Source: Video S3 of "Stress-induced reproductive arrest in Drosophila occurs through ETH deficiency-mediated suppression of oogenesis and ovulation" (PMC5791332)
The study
The authors examine how ecdysis triggering hormone (ETH), octopamine and ecdysone act on the female reproductive tract and egg production, with and without heat or nutritional stress. They use genetics, hormone treatment and imaging of dissected tissue.

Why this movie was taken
It follows living ovaries dissected from adult females and kept in fly saline. 109-53-Gal4 drives the calcium sensor GCaMP6S in the ovary epithelium; GCaMP6S gets brighter when calcium rises. Octopamine (50 μM) is added to the bath during the recording, at the orange arrow; red arrows mark the base of the ovary. There is one panel, widefield fluorescence through a 40X water objective, in false colour (presumably blue low, green to yellow higher; no colour key is given). The methods give 4 images per second and a field of about 172 by 130 µm; the movie plays at 8X speed. The two frames seen have no clock or scale bar.

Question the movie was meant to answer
How do the tissue and its calcium signal behave before and after octopamine is added, and where does anything change?

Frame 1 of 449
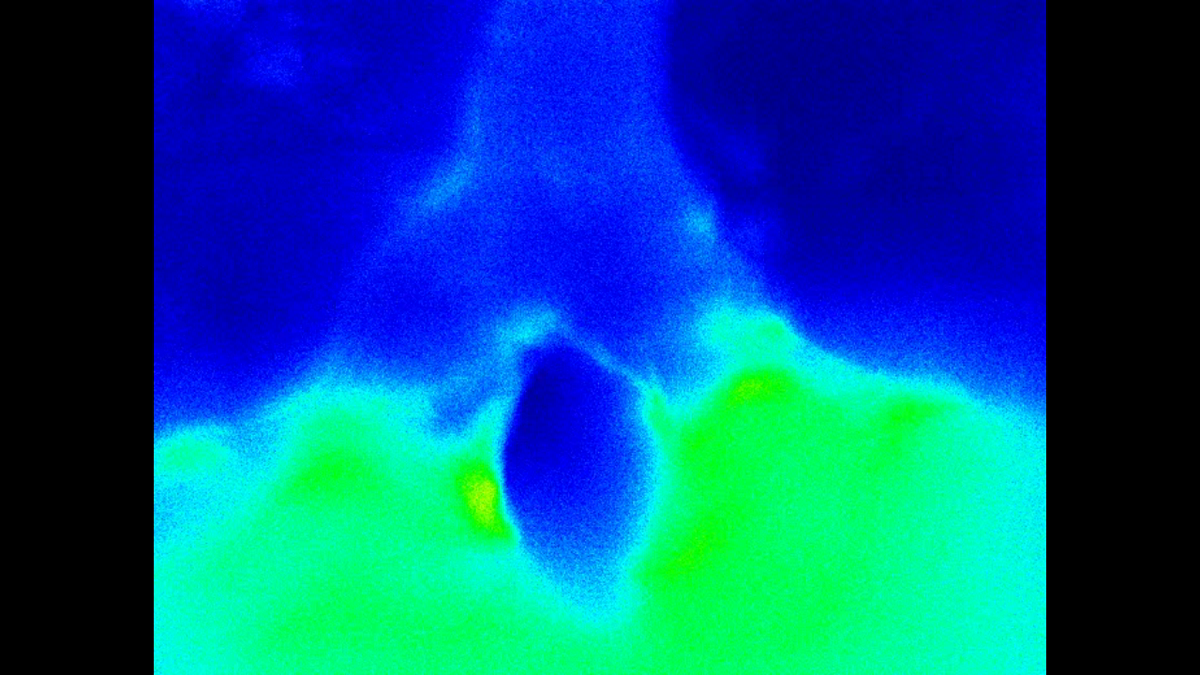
This is the egg-delivery end of a fly ovary. Ovarioles mature eggs inside a muscular sheath, and their bases converge on an epithelial calyx that opens into the lateral oviduct. The broad, strongly fluorescent tissue is probably the ovary base, and the dim stalk, roughly 35–40 µm wide, is probably the oviduct leaving it. The dark oval between them could be a gap between tissue folds or an unlabelled structure; one frame cannot settle this.

In other work, octopamine released by neurons innervating the tract promotes ovulation: it enhances ovary contractions, relaxes the oviduct, and acts through receptors such as OAMB, which can raise calcium in epithelial cells. ETH is thought to act upstream, on octopamine neurons. Adding octopamine directly to the bath bypasses those neurons and tests whether the isolated tissue itself can respond.

No octopamine arrow has appeared, so I take this as the unstimulated baseline. The GCaMP signal is already uneven, high in the ovary base with small peaks beside the oval and at the shoulder near the stalk. Those peaks could mean higher resting calcium, but also more sensor or thicker, overlapping epithelium in widefield. Only change over time can separate these, and contraction cannot be judged yet.

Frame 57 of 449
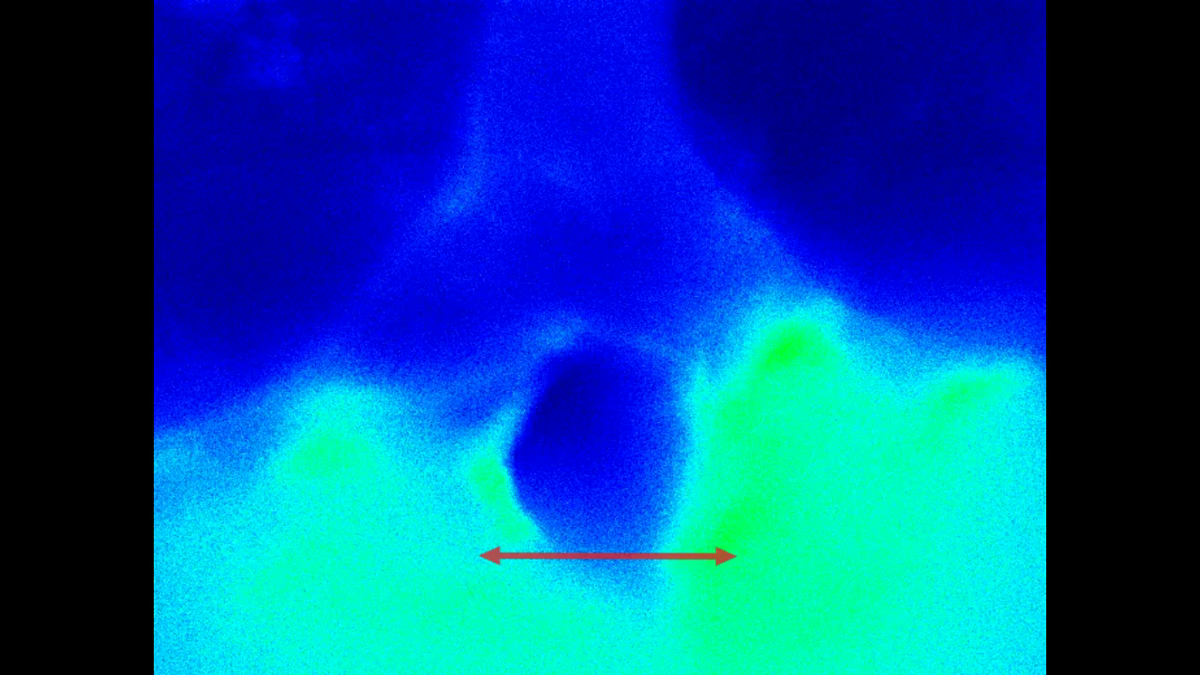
The ovary base is slowly spreading while its calcium signal sinks, and the octopamine arrow has not appeared, so this is still the tissue's own baseline. The authors' red arrow spans the dark oval and its flanks, which supports my reading of this region as the ovary base.

The flank on the shoulder side shifts outward and toward the oviduct by roughly 10 µm, while the opposite lobe barely moves. The oval widens from about 30 to 34 µm, so this is local deformation rather than whole-sample drift. The motion is gradual, with no twitch or rebound, which probably means muscle tone easing or a passive settling of the tissue; softening edges suggest some focus change too.

GCaMP falls steadily nearly everywhere, including the peak beside the oval. Calcium may be recovering from dissection, but such a uniform decline fits photobleaching at least as well. No calcium wave or contraction has occurred, so a later response must be judged against this falling, drifting baseline.

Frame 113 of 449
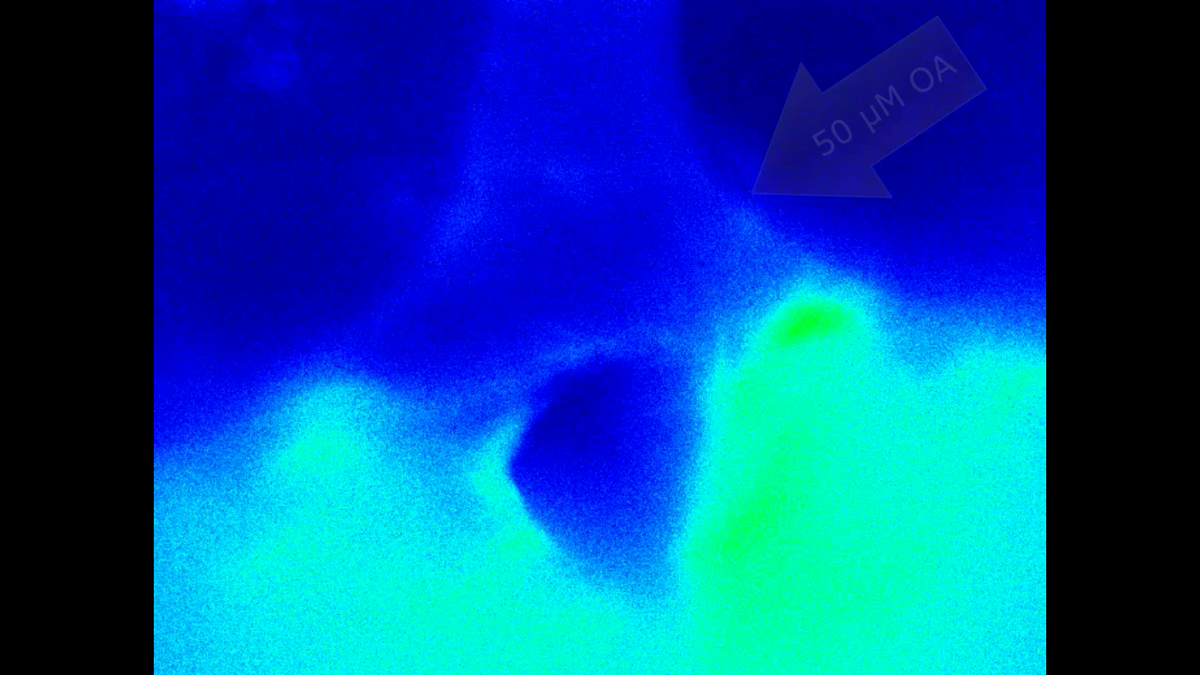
The ovary base is still creeping without octopamine's help: the drug arrow is only now fading in, so this interval is almost entirely baseline. The shoulder beside the oviduct moves another 6–7 µm outward and toward the oviduct, while the opposite wall of the oval stays nearly fixed. The oval becomes more triangular as its far wall tilts. This takes about 14 s, if each movie frame is one recorded image, and nothing rebounds. That fits slow loss of muscle tone or passive settling better than rhythmic contraction.

GCaMP fades a little further in both lobes, then levels off for about the last 6 s, while the shoulder crest holds or brightens slightly. My earlier emphasis on a uniform decline was therefore too simple: bleaching alone cannot explain the crest. Local calcium could be rising there, but because the crest is moving, folding or a focus change is at least as likely. Neither lobe shows a burst or rapid flicker, so the epithelium and its muscle give a quiet, nearly level reference. The oviduct stays dim and barely changes.

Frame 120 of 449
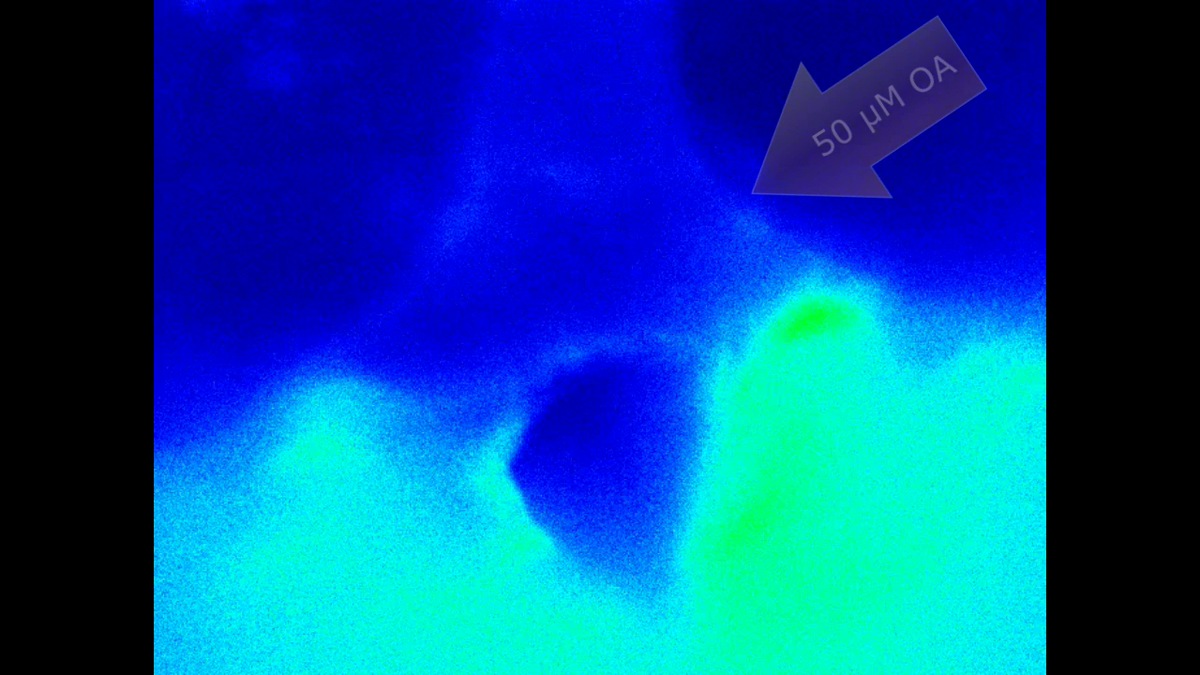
The ovary base shows no visible response as the octopamine arrow fades in. The epithelium's GCaMP signal stays level in both lobes, along the walls of the oval and in the dim oviduct, apart from pixel noise. The shoulder crest shifts by under 1 µm toward the oviduct, about what the earlier creep predicts for this interval (just under 2 s if each movie frame is one recorded image), so the drug has not visibly sped up or reversed that motion.

This silence is not evidence of insensitivity. Octopamine probably still has to mix through the saline and reach receptors on the tissue, and receptor-driven calcium release usually adds its own delay. The fading arrow also marks the moment of addition only approximately. The interval is best treated as the last stretch of baseline: a real response should be a calcium rise, or a movement clearly faster than this creep.

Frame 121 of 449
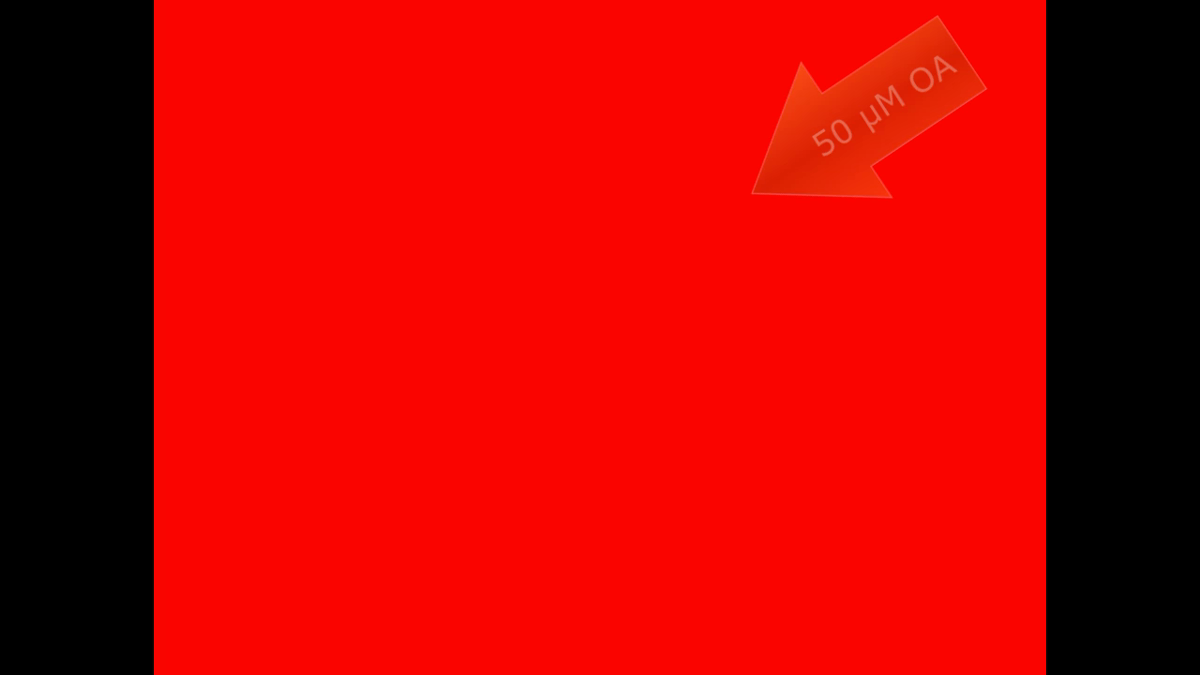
The tissue's response cannot be read here, because the whole detector has saturated in a single step (about 0.25 s if each movie frame is one recorded image). This is not an octopamine-driven calcium surge. GCaMP can brighten only where cells express it, yet the tissue-free saline reaches the same maximum as the ovary base and the dim oviduct, with no origin, spreading front or surviving tissue outline. Calcium release through receptors such as OAMB would begin in the epithelium and follow its shape. Stray light reaching the camera while someone adds the drug is the likeliest cause, though the frame cannot prove it.

If so, the flash marks the moment of addition better than the fading arrow does, and my previous note's idea that octopamine was already mixing into the saline may have been premature: the silence then was probably just baseline. Any calcium change or contraction during the flash is hidden, so the response must be judged once the tissue reappears.

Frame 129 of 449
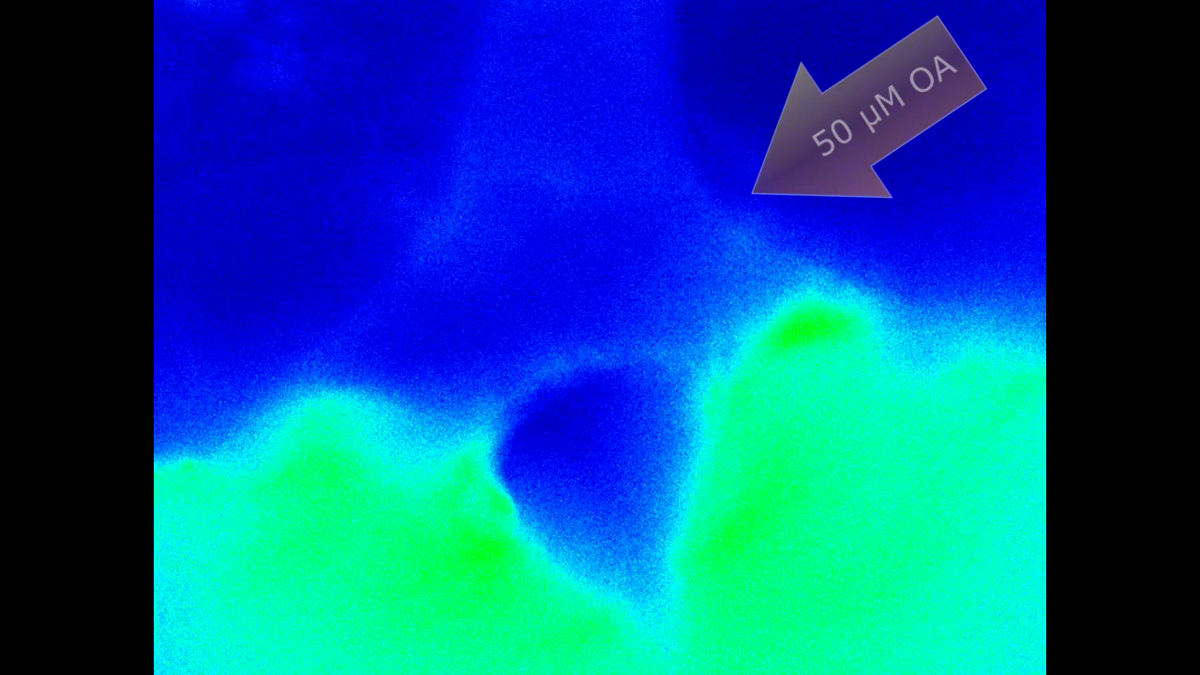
The lobe opposite the shoulder comes out of the flash changed, probably because it has briefly raised calcium and contracted. Its GCaMP is clearly higher than just before the flash, most of all at its outer edge and beside the gap, and its gap wall has been drawn about 3–4 µm toward it. The shoulder lobe, oviduct and saline are only slightly brighter, by similar amounts, so a little stray light may linger. An even veil of light would not explain the larger local gain or the displaced wall.

What set this off is open. Octopamine has had very little time to mix and bind its receptors, and the mechanical disturbance of adding it could excite muscle too.

The flash itself still reads as stray light: saturation lasts about 2 s, then vanishes within one image (about 0.25 s if each movie frame is one recorded image), and the tissue-free saline goes dark again too. The sensor cannot have saturated in saline. What the tissue did during those 2 s is hidden, so the start of this activity cannot be timed.

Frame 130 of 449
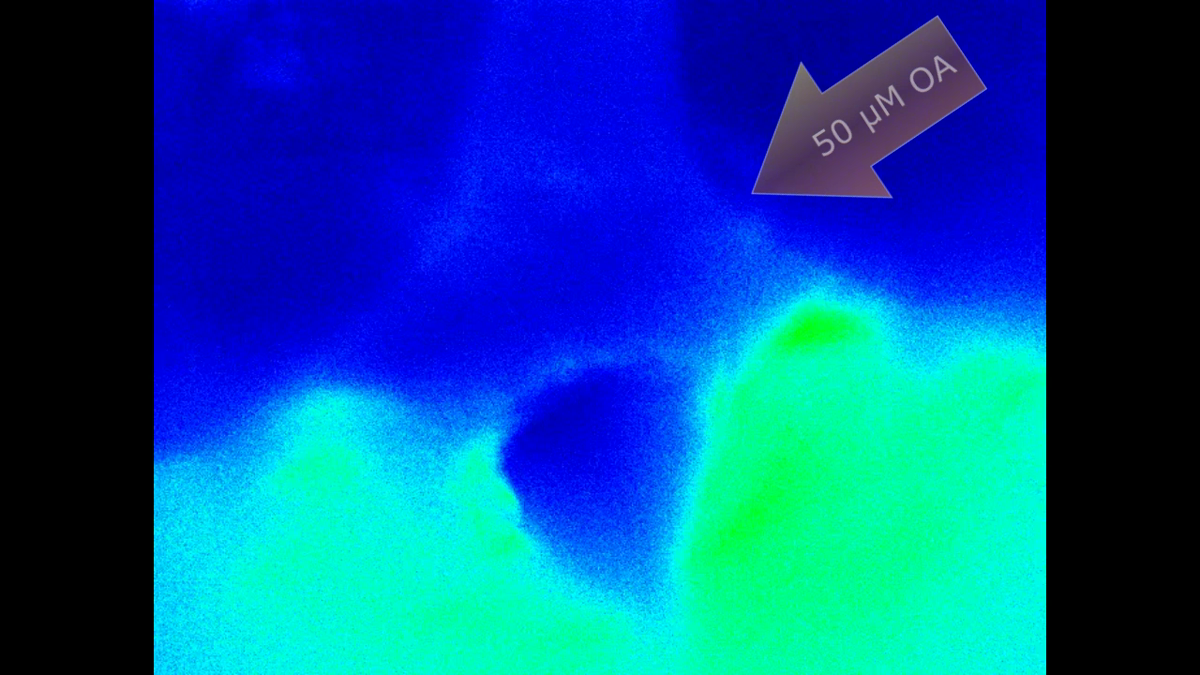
The lobe opposite the shoulder is probably ending a brief calcium burst and starting to relax. In roughly 0.25 s it loses most of its extra GCaMP signal, and its gap wall moves back toward the shoulder by about 1 µm, reversing part of the pull seen just after the flash. The shoulder lobe does not lose signal, so the change belongs to one side of the ovary base.

The loss is strongest at that lobe's outer edge and in the strip beside the gap, where the signal had been raised. This local pattern, together with the returning wall, fits calcium falling as muscle lets go. The saline beside the lobe darkens slightly as well, so some fading stray light contributes. The drop is also fast for GCaMP6S, which keeps uneven stray light possible as a larger cause. Fluid pushed by the addition could move the tissue too, but would not by itself dim one lobe.

No tissue-wide calcium rise is visible. A disturbance from pipetting remains as good a trigger as octopamine this early.

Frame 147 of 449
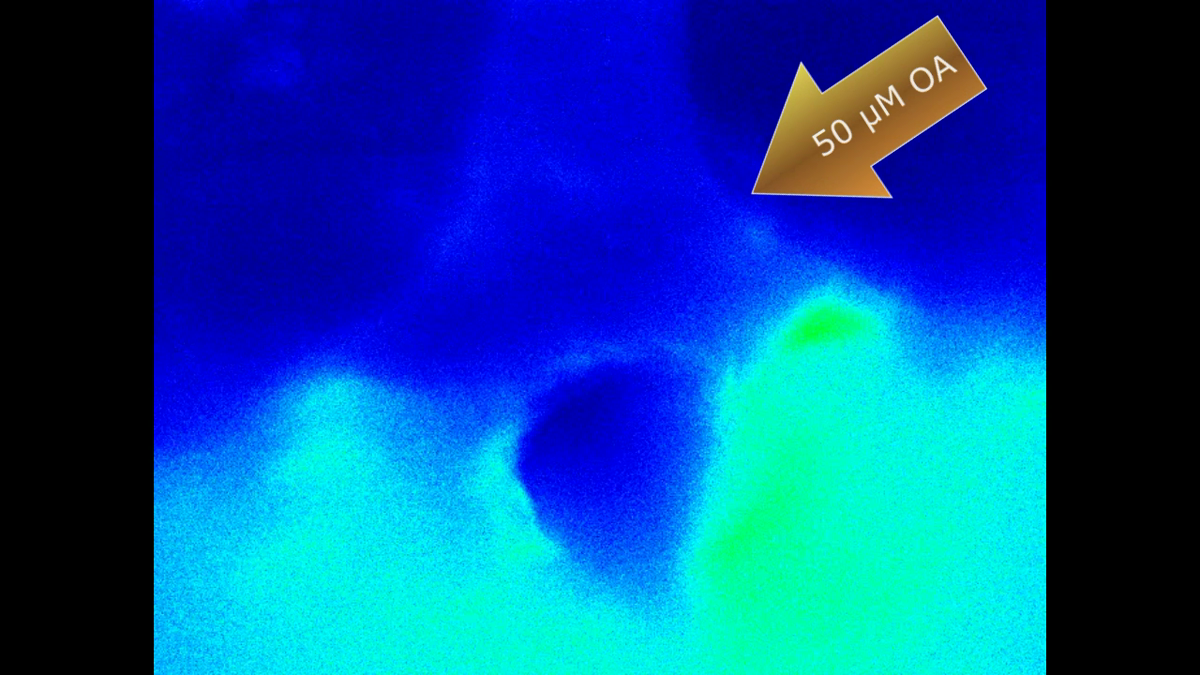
The ovary base is settling back to rest rather than starting a response. The wall opposite the shoulder moves about 3 µm toward the shoulder over roughly 4 s, which brings it back to where it lay before the flash, and the oviduct edge shifts the same way by about 2 µm. The opposite lobe also rises 1–2 µm toward the oviduct, regaining its earlier level. This looks like muscle in that lobe relaxing, although fluid settling after the addition could help move the tissue.

GCaMP drops in both lobes, quickest over the first 2 s and slowly afterwards, until the opposite lobe is back near its baseline and the shoulder lobe slightly below. The saline darkens over the same time, so fading residual light probably accounts for part of the decline, with falling calcium adding to it.

No new burst or distinct contraction occurs in either lobe. Octopamine has probably reached the tissue by now or is still penetrating it; either way, the muscle is quiet about 5 s after the flash ended.

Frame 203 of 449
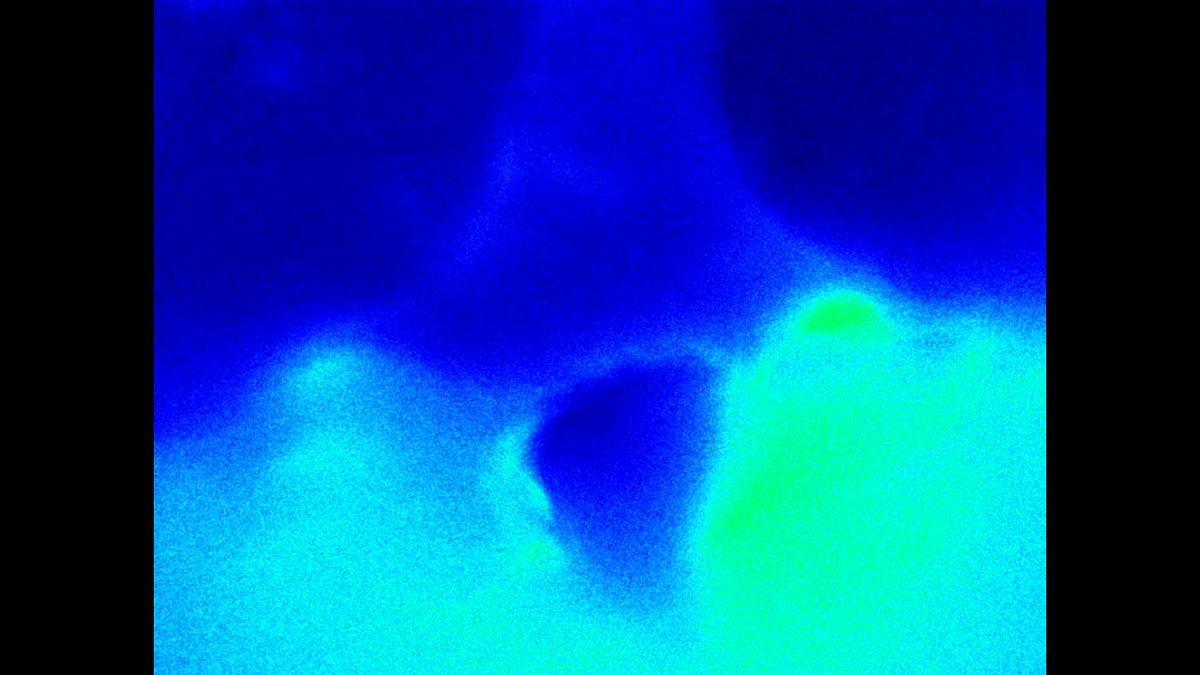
The two lobes of the ovary base now fire calcium bursts in turn, and each appears to pull the tissue toward itself, so muscle has probably begun contracting. About 8 s after the flash ends, GCaMP jumps in the shoulder lobe within about 0.5 s and stays raised for 2–3 s. The gap walls and oviduct edge swing several µm toward that lobe, and its crest draws back about 4 µm from the oviduct. Some 3.5 s later the opposite lobe fires for about 3 s, and the gap wall swings 7 µm the other way. The shoulder lobe then fires again, 9 s after its first burst, and the tissue returns.

Within a burst the signal flickers up and down between images while the tissue moves less than 0.3 µm, so a focus change cannot explain the flicker; the slower brightening may still include some tissue thickening. The saline stays dark. In other work, bath octopamine induces calcium transients in ovary muscle (PMC10917510), and both the outer sheath and the ovarioles' epithelial sheaths contain striated muscle (PMC1526757). The sensor line probably reports that contractile layer, though the movie cannot show the cell type. Separate firing suggests at least two muscle units, perhaps belonging to the two ovaries.

The delay suits octopamine, but isolated ovaries also contract in spontaneous bouts, so one recording cannot prove it.

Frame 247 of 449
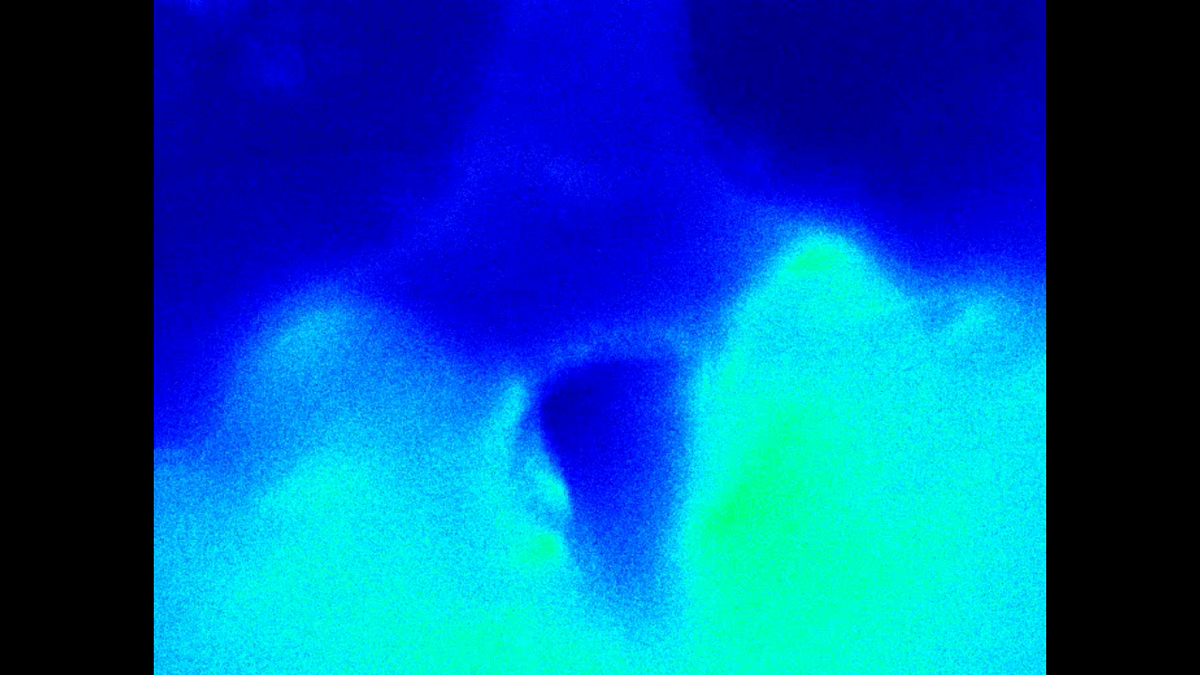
The lobes keep alternating, so calcium bursts and contraction now look coupled and repeated. About 23 s after the flash ends, the lobe opposite the shoulder fires for nearly 4 s, and the gap walls and oviduct edge swing about 5 µm toward it. The shoulder lobe begins its own burst before this one ends; its crest draws back about 4 µm, and the walls and oviduct return toward the shoulder. Its burst comes about 9 s after the previous one, as before, so each lobe seems to have its own rhythm rather than sharing one wave. GCaMP flickers rapidly during the bursts, as expected of repeated calcium spikes in muscle.

No such cycle occurred in the roughly 30 s baseline, which favours octopamine as the cause. The evidence is limited: in other isolated ovaries the sheath contracts about 5.7 times per minute without added drug, in bouts 0.3–2.5 min apart, and octopamine strengthens contractions without speeding them up (PMC1526757).

A sustained shape change underlies the cycle. Both lobes end about 7–8 µm nearer the oviduct, and the gap narrows from about 36 to 28 µm, which suggests shortening that is not fully released or tissue being squeezed toward the oviduct. The oviduct stays dim and does not visibly widen.

